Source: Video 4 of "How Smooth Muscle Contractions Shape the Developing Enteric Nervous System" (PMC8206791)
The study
The authors examine how the enteric nervous system (ENS) takes shape in fetal chicken and mouse guts, and how spontaneous contractions of the circular smooth muscle act on it, using immunostaining, live imaging, organ culture and mechanical modelling.

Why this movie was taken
It is the mouse part of the live imaging. An isolated E16.5 gut segment carries a genetic YFP reporter in neural crest-derived cells (Ht-PA::Cre system; exact genotype of this sample not stated). Green shows the YFP+ myenteric plexus; muscle is not labelled. The caption and title card say jejunum, but the main text calls it duodenum. The segment is held on a thin glass rod in its lumen, clear of the dish bottom, in carbogen-saturated DMEM at 37°C, without added drug as far as stated. Inverted spinning disk confocal, ×4, no z-stack, so tissue can leave the focal plane. Stated acquisition is 1 Hz; the printed clock (min:sec) reads 01:35 at the end. The movie opens with a title card. Scale bar 200 µm.

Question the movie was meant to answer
How does the labelled network move and deform, along and across the gut, during spontaneous circular muscle activity?

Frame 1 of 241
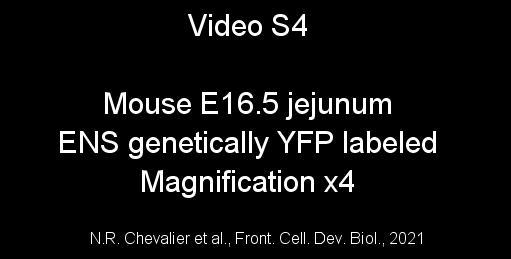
The system is the wall of a fetal mouse small intestine at E16.5, where a young nervous network sits inside a muscle that already moves. Neural crest-derived cells, having colonised the gut days earlier, have by this stage gathered into the myenteric plexus, a mesh of neurons, glial cells, progenitors and their fibres just outside the circular smooth muscle. Those cells carry the YFP reporter, so YFP reports lineage and position, not neuronal firing or calcium.

In fetal gut, circular muscle is known to contract spontaneously: calcium enters the smooth muscle cells, actomyosin shortens them around the circumference, and activity spreads to coupled neighbours. Early on this is myogenic; in mouse, neural control of motility emerges only around late gestation, so the plexus here is probably mostly a passenger. Because it is bound to the muscle and matrix, a contraction should squeeze it circumferentially and may pull or stretch it along the gut. The unlabelled muscle must therefore be inferred from how the plexus moves and deforms, with the luminal rod perhaps limiting how far the wall can narrow.

The segment's state is still unknown: this frame is only the title card, which names the tissue as jejunum, and shows no plexus or contraction yet.

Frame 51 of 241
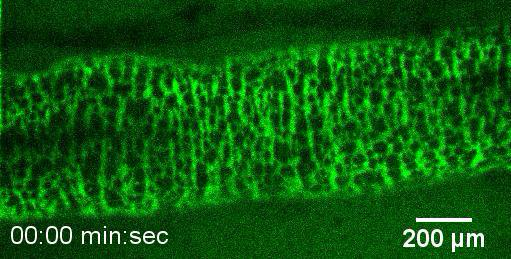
The neural crest-derived cells have already joined into a continuous myenteric plexus around this segment: YFP+ strands enclose unlabelled gaps tens of micrometres across. The clock reads 00:00, so this first live view gives the starting geometry rather than a movement.

The plexus is not uniform. In the left and middle parts many strands run around the gut, parallel to the expected direction of the circular muscle fibres, with meshes drawn out the same way, whereas toward the right end the meshes are rounder. The cells may have been guided by aligned muscle and matrix as they condensed, but local muscle shortening could also be packing the strands together along the gut. The shallow dip in the upper margin, beside closely spaced strands, could be a mild contraction or simply the resting shape; only its later movement can decide. The faint midline at left probably reflects the curved wall leaving the focal plane, not missing neural cells.

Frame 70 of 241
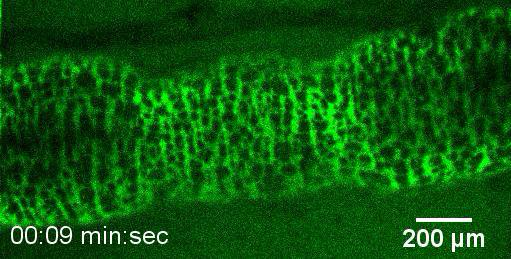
The circular muscle now fires its first clear contraction, which splits into two rings travelling apart. For about 5 s the wall is nearly still, then at 6 s both margins pinch in just beside the shallow dip. By 8 s the squeezed zone has lengthened and narrowed by roughly a fifth; by 9 s its centre is re-widening while constrictions persist on either side, each having moved about 300 µm (roughly 100 µm/s). This two-way spread fits myogenic excitation passing between coupled muscle cells, with relaxation following behind, rather than directed peristalsis. Calcium and neural drive are not tested here.

Within the squeezed zone, the plexus follows the wall: circumferentially drawn-out meshes become shorter and rounder, and YFP+ strands crowd together, brightening through packing or focus. The elongated meshes therefore look like the uncontracted state, not the muscle shortening I suggested earlier. Meanwhile, the right end widens, probably because displaced luminal fluid distends it, and its dimming midline suggests that wall bulging out of focus.

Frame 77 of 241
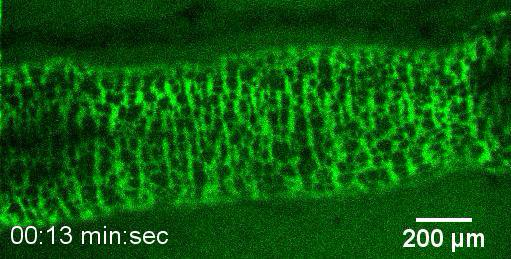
The circular muscle carries its two contraction rings further outward, but they now behave differently. The right ring travels about 450 µm in roughly 4 s, a little above 100 µm/s, and squeezes the previously distended right end by about a fifth. The left ring covers only another 150 µm or so at a similar speed, then stops by about 11 s and flattens to a shallow dip. It halts rather than slowing gradually, suggesting that excitation or force fails abruptly there. Behind both, the muscle relaxes and the wall re-widens.

The plexus shows this is a travelling state, not travelling tissue: YFP+ junctions and a large mesh near the lower margin stay almost in place along the gut while the right ring passes. Its strands crowd and meshes become rounder inside the ring, then meshes lengthen circumferentially again behind it, so the deformation is largely reversible within seconds. The right midline also regains detail as the wall narrows, supporting the view that bulging had taken it out of focus. The unequal rings could reflect regional excitability, refractoriness or luminal load; this movie cannot separate these.

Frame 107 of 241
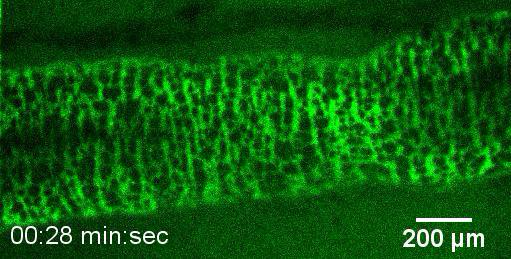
The circular muscle now carries a second wave from a different origin. From about 16 s a fresh constriction enters at the left end of the segment, and by 28 s one ring has crossed about 1.3 mm rightward, at about 90 µm/s at first and 130 µm/s later. Just left of the dip the ring weakens at 21–22 s, then the wall around the dip contracts almost all at once at 23 s, so muscle there may be poorly coupled on one side and easily triggered on the other. The ring then passes through the stretch where the first contraction began, narrowing the wall by roughly a fifth there, so that muscle had recovered within about 18 s. Because left-end muscle contracts strongly here, the earlier fading is probably not fixed inexcitability; temporary refractoriness or load remain possible. Variable initiation sites suit myogenic excitation, but oral-anal orientation is unknown, and a one-way wave alone cannot exclude neural influence.

The plexus again deforms locally and recovers. Its YFP+ strands crowd around rounder meshes inside the ring, while meshes behind lengthen circumferentially again. Ahead, the wall bulges and its midline dims, first beside the entering ring and later at the right end. This supports displaced luminal fluid stretching the plexus around the gut.

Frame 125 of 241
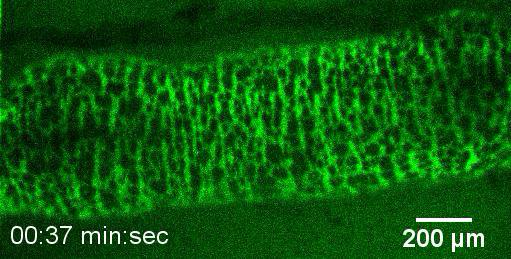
The circular muscle completes its second contraction wave and, after a brief quiet spell, a third begins. From 28 to about 32 s the ring covers the remaining few hundred micrometres to the right end, slightly above 100 µm/s, and by 32–34 s the wall behind it has relaxed. The plexus recovers with it: crowded YFP+ strands spread apart and meshes lengthen circumferentially, while the large mesh near the lower margin drifts back about 40 µm leftward.

By 37 s both margins pinch in at the left end, about 21 s after the previous wave entered there, hinting at a recurring pacemaking site out of view. Two waves cannot establish a rhythm, and the first contraction began elsewhere.

The right end already widens and its midline dims by 35 s, before any pinch is visible in the field. Then, around 36–37 s, the wall at the extreme right edge narrows for about a second without any ring travelling inward. Muscle just outside the field on the right has probably contracted and pushed luminal fluid in, so the plexus can be stretched by remote contractions as well as squeezed locally.

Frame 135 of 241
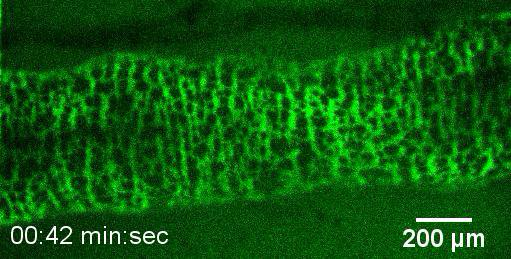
The circular muscle starts this third contraction at two places, so the left-end pinch was not the only origin. Beside the old dip a ring deepens by 38 s and narrows the wall by roughly a fifth, while muscle at the left end also stays pinched. The new ring starts just left of the dip, about 200 µm from where the first contraction began just right of it. The dip's surroundings may therefore be a broadly excitable region rather than one fixed spot, and two nearly simultaneous origins weaken the idea of a single pacemaker.

The dip ring travels only rightward, at about 130 µm/s, then a broad new stretch of some 350 µm contracts almost at once between 41 and 42 s. The left ring moves right at about 90 µm/s and stops near 40 s without reaching the dip; it is probably running into refractory muscle or colliding with leftward excitation.

Between the rings the wall bulges with a dimmed midline, consistent with trapped luminal fluid. The plexus therefore experiences both loads side by side: YFP+ meshes stay long around the bulge, while those ahead of the ring crowd and round within about a second of its arrival. The network near the right end is also pushed about 50 µm rightward as the broad stretch narrows.

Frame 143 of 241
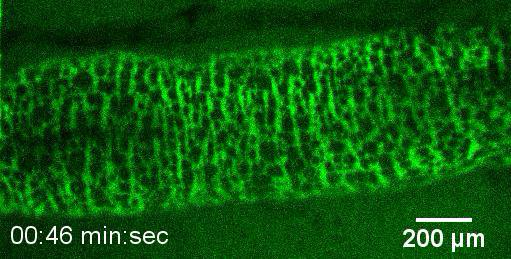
The circular muscle carries the dip-born ring out toward the right end, still at roughly 100–130 µm/s, while the muscle behind it relaxes. By 44 s the stretched meshes there are crowded and rounder, in a wall about a fifth narrower. In the ring's wake the wall re-widens, and YFP+ strands separate and lengthen around the gut as the midline dims.

This time the plexus also moves clearly along the gut. Between 42 and 46 s the large lower mesh is drawn about 50 µm leftward, and strands near the upper margin at the right move about 90–110 µm, while strands at the far left hardly shift. The network therefore shortens lengthwise as the broad contraction relaxes, which rules out simple drift of the whole segment, although tilting on the rod could add to it.

The left ring never crosses to the dip and simply relaxes, which fits blocked excitation, probably in recently active muscle. Then, between 45 and 46 s, the extreme left edge narrows abruptly while the wall beside it bulges. This is probably a fourth contraction entering, only about 9 s after the last left-end pinch, which would weaken the roughly 21 s rhythm I suggested earlier. A single time point cannot confirm it.

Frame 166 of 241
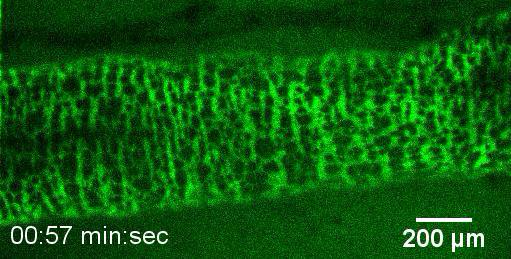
The circular muscle fires from at least two regions, and their contractions converge. The suspected fourth contraction is now confirmed: a ring enters from the left end, lies roughly 350 µm into view by 50 s and has mostly relaxed by 52 s. At 53 s the dip region pinches again, either by its own excitation or triggered by the fading wave, whose shallow remnant is creeping toward it. The muscle there has now contracted, by local firing or a passing wave, about every 15 s.

By 55 s the dip contraction has spread rightward, while a second pinch has appeared near the right end, which last contracted about 11 s earlier, so refractoriness there is fairly short. Between them the wall bulges, probably with trapped fluid, and the plexus stretches circumferentially. By 57 s the bulge is gone: that wall is about a quarter narrower, its YFP+ strands crowd and its meshes round, while meshes at the dip lengthen again. As it narrows, strands on its two sides move apart, by about 25 µm leftward and 45 µm rightward, so the wall probably lengthens along the gut too. The two fronts have probably met; mutual annihilation, expected if each runs into refractory muscle, is not yet shown.

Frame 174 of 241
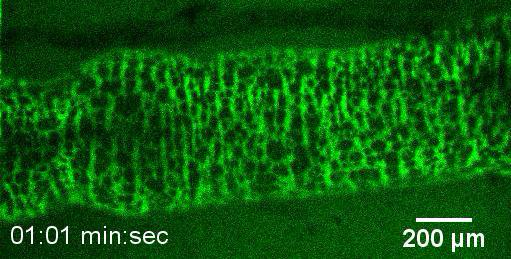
The two converging contractions end where they met, while the circular muscle launches a new ring from the left end. After 57 s, the shared constriction fades, and by 01:01 that wall is about a tenth wider again. Neither front re-emerges beyond the meeting site, so this supports mutual annihilation, as reported for opposing waves in embryonic chick gut (PMC5319669), probably because each met refractory muscle. The YFP+ strands there separate and their meshes lengthen circumferentially.

From 59 s the left end pinches again, roughly 13 s after its last entry; irregular intervals (about 21, 9 and 13 s) argue against a steady pacemaker. The ring advances to about 300 µm at roughly 90 µm/s, narrowing the wall and crowding the plexus, with a slight bulge ahead.

The plexus also closes in along the gut on the fading constriction: strands in the left and middle shift about 45–70 µm rightward and those near the right end up to about 45 µm leftward, while the large lower mesh between them barely moves. The wall there had probably lengthened as it narrowed and now shortens back, so the network is loaded lengthwise too.

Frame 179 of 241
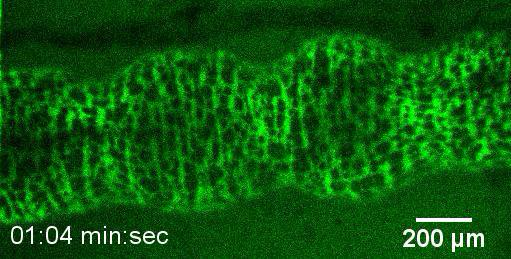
The circular muscle now contracts in three separate places, loading the plexus with alternating squeeze and stretch. Near the right end a contraction appears by 01:02, about 7 s after that region last fired, so its refractory period is short. By 01:04 its leading edge has spread roughly 250 µm leftward, at about 120 µm/s, and the wall is about a fifth narrower; the YFP+ strands crowd and the meshes round within about a second. Meanwhile the left ring keeps advancing at roughly 90 µm/s, its leading edge about 200 µm further on, as muscle behind it starts to relax.

Between 01:03 and 01:04 a third pinch forms about 250 µm right of the old dip. Neither ring had reached it, so it probably began locally, although stretch from displaced fluid could have triggered it. The wall bulges on both sides, and meshes there lengthen circumferentially. In the right bulge, the large lower mesh is carried outward about 20 µm, with a similarly small shift along the gut, consistent with luminal fluid trapped between contractions.

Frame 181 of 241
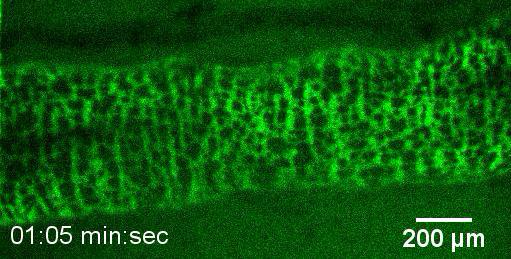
The circular muscle resolves the three-ring pattern within about a second. The stretch that bulged between the central and right pinches narrows by roughly a fifth, while the right end re-widens. Contraction has probably spread into the bulge from one or both sides and driven luminal fluid rightward past relaxing muscle, although passive recoil as that fluid escaped could add to the narrowing. On the other side, muscle at the left end relaxes, but the left ring's front has come close to the dip, and the wall between it and the central contraction begins to narrow too. The gap there is being closed from one or both sides, so the left ring cannot be said to have failed.

In the former right bulge, the plexus switches from circumferential stretch to squeeze: its YFP+ strands crowd and meshes round. It is also pulled along the gut. The junctions flanking the large lower mesh shift about 25 and 45 µm rightward, lengthening that stretch by about a tenth, and strands farther right move about 50–60 µm, while strands in the left half move about 25–35 µm the other way. This mesh is therefore less fixed than I described; narrowing probably lengthens the near-incompressible wall, pushing the network outward from the central contraction.

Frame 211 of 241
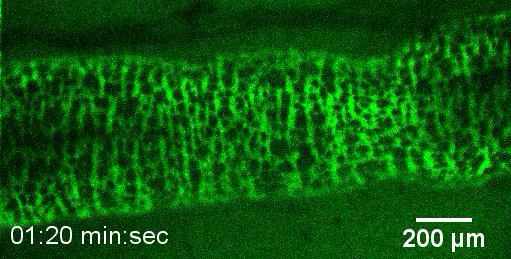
The circular muscle goes quiet for a few seconds, then the dip region launches another contraction that travels rightward. First the previous pattern finishes. Around 01:05 the wall about the dip narrows almost all at once, where the left ring and the central contraction come together; no front continues beyond, and by 01:08 it has largely relaxed. The network recoils lengthwise by 01:09: strands on the left return about 40 µm rightward and those on the right about 50–80 µm leftward. By 01:10–01:12 most of the wall has relaxed and its YFP+ meshes are long around the gut.

By about 01:14 the dip narrows again, some 9 s after its last contraction, reinforcing the idea of a recurrently excitable region. Its ring reaches about 700 µm to the right by 01:20, at roughly 130 µm/s. The plexus crowds and its meshes round inside the ring, then lengthen behind it, while the right end bulges and its midline dims, probably with displaced luminal fluid.

No clear leftward partner appears, although muscle on both sides had contracted recently. Refractoriness alone therefore explains the asymmetry less well; weaker coupling or excitability, or greater luminal load, on the left may contribute. The left end launches no visible ring here, again unlike a steady pacemaker.

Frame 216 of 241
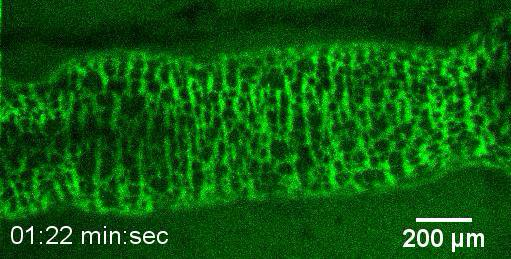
The circular muscle carries the dip-born ring into the right end while a new contraction enters from the left. The ring covers about 250–300 µm in some 2 s, slightly above 100 µm/s, narrowing the bulged right end by about a fifth; its dim midline regains detail as YFP+ strands crowd there. The wall behind re-widens by about a fifth and its meshes open, while the large lower mesh again stays almost in place along the gut.

By 01:21 the left end pinches, and by 01:22 it is about a fifth narrower, with the squeeze reaching roughly 200 µm into view. Ahead, the wall bulges slightly and meshes lengthen around the gut, probably from displaced luminal fluid. About 22 s have passed since the last left-end entry, after gaps of about 21, 9 and 13 s, so timing remains irregular. Muscle at the far left is clearly excitable, so any weakness behind the missing leftward ring probably lies nearer the dip, or in coupling or load.

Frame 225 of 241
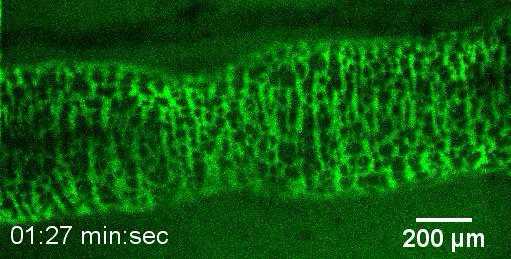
The circular muscle carries the left-born ring all the way to the old dip and into it, as the second wave did; the ring that entered at 37 s had stopped short. Between 01:22 and 01:27 the ring advances about 600 µm, roughly 130 µm/s, narrowing the dip wall by about a fifth. The dip last fired about 12 s ago, so its muscle has probably recovered. The stretch just left of the dip shortens less strongly than the muscle on either side, again as in the second wave, so it may be a weak link that excitation can nevertheless cross. The ring seems to leap forward between 01:25 and 01:26, so local firing at the dip may have joined it.

Behind the ring, the left end re-widens. In the former left bulge, YFP+ strands stay nearly in place along the gut while crowding around rounder meshes as the ring passes. Ahead, the wall bulges slightly and meshes lengthen circumferentially, probably through displaced luminal fluid, and strands there are pushed about 20–30 µm rightward as the right end relaxes from the previous wave.

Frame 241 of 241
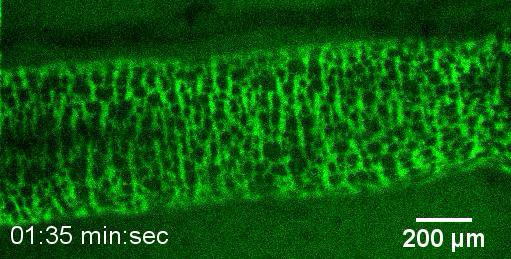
The circular muscle carries the left-born ring past the dip to the right end, the second clear crossing of the whole visible segment. Between 01:27 and 01:33 the ring travels about 800 µm, roughly 130 µm/s. The right stretch last contracted about 11 s earlier, so recovered muscle probably let excitation continue. No leftward partner appears, as expected if the muscle behind is refractory, but direction alone cannot exclude neural input.

Ahead, the right end bulges and its midline dims by 01:29, probably from displaced luminal fluid. By 01:31 the wall inside the ring is about a fifth narrower, its YFP+ strands crowded and its meshes rounder; by 01:35 it has largely re-widened there, while the far right remains narrow. Behind the ring the network settles back leftward, the large lower mesh by about 30 µm and strands in the right half by up to 60 µm.

Thus this movie shows the plexus repeatedly squeezed and stretched around the gut and also shifted back and forth along it, with smaller strains lengthwise than around the gut, recovering within seconds. It does not show lasting remodelling, which would need longer observation and blocked contractions to test.

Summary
In this E16.5 mouse gut segment, unlabelled circular muscle contracts spontaneously and deforms the YFP+ myenteric plexus bound to it. After about 5 s of near-rest, muscle beside a shallow dip contracted at 6 s and sent rings both ways. A left-born ring crossed from about 16 to 32 s. From 37 s, muscle fired at the left end and beside the dip; around 53–57 s, dip and right-end contractions converged, then faded without re-emerging. Three sites were active by 01:04, and the gaps between them closed within about a second. After a quiet spell, the dip region fired at 01:14, and a left-born ring crossed from 01:21 to about 01:34. Rings travelled at about 90 µm/s left of the dip and mostly 105–140 µm/s beyond it, although some stopped.

Each ring narrowed the wall by roughly a fifth to a quarter, crowding strands and rounding meshes; relaxation lengthened the meshes around the gut again within seconds. Variable origins, two-way spread and colliding fronts fit myogenic excitation with refractoriness. In mouse, motility at this age is reported to be purely myogenic (PMC11363105), and opposing waves annihilate in embryonic chick gut (PMC5319669), but neither calcium nor neural drive was tested here.

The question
Largely answered. Across the gut, the plexus moves with the wall, squeezed inside rings (frames 70, 107, 166) and stretched circumferentially beside them or after relaxation (frames 77, 107, 241). Along the gut, many passing rings shift strands only 10–40 µm, but broad or colliding contractions move them 50–110 µm and back (frames 135–143, 162–190). Around 01:03–01:05 the network was pushed outward both ways from the central contraction, lengthening by roughly an eighth before recoiling. Lengthwise strain is thus real but usually smaller than strain around the gut. Limits are the single focal plane, possible tilting, and timing: the clock advances about 0.5 s per image although 1 Hz is stated, so if 1 Hz is right all speeds halve. Muscle activity is inferred from wall shape, and 95 s cannot show whether repeated loading shapes the network permanently.

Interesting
1. The dip region contracted about every 15 s four times, then every 9–12 s, sometimes locally and sometimes with a passing wave. Local starts shifted by about 200 µm, so it may be an excitable region rather than one spot, or a place where the rod or stretch triggers firing. Moderate confidence; calcium imaging of the muscle with tetrodotoxin, and repositioning the rod, would test this.

2. Muscle just left of the dip shortened weakly in every wave from the left. One left-born ring stopped there, one faded just before the dip fired, one met another contraction and two crossed; converging fronts disappeared. A poorly coupled stretch plus temporary refractoriness could explain this. Moderate confidence for collisions, lower for the weak link, where load may matter; paired stimulation at varied intervals, with luminal pressure controlled, would separate them.

3. The wall bulged ahead of or between rings, once before any visible contraction, followed by a brief narrowing at the edge of view. Displaced luminal fluid probably stretches the plexus remotely, so its cells experience alternating stretch and squeeze. Fairly confident about stretch, less about fluid; draining or pressure-clamping the lumen would test the cause. Mouse enteric neurons are reported to be mechanosensitive from E14.5 (PMC11363105), so calcium imaging of neural crest-derived cells would show whether these natural loads activate them.

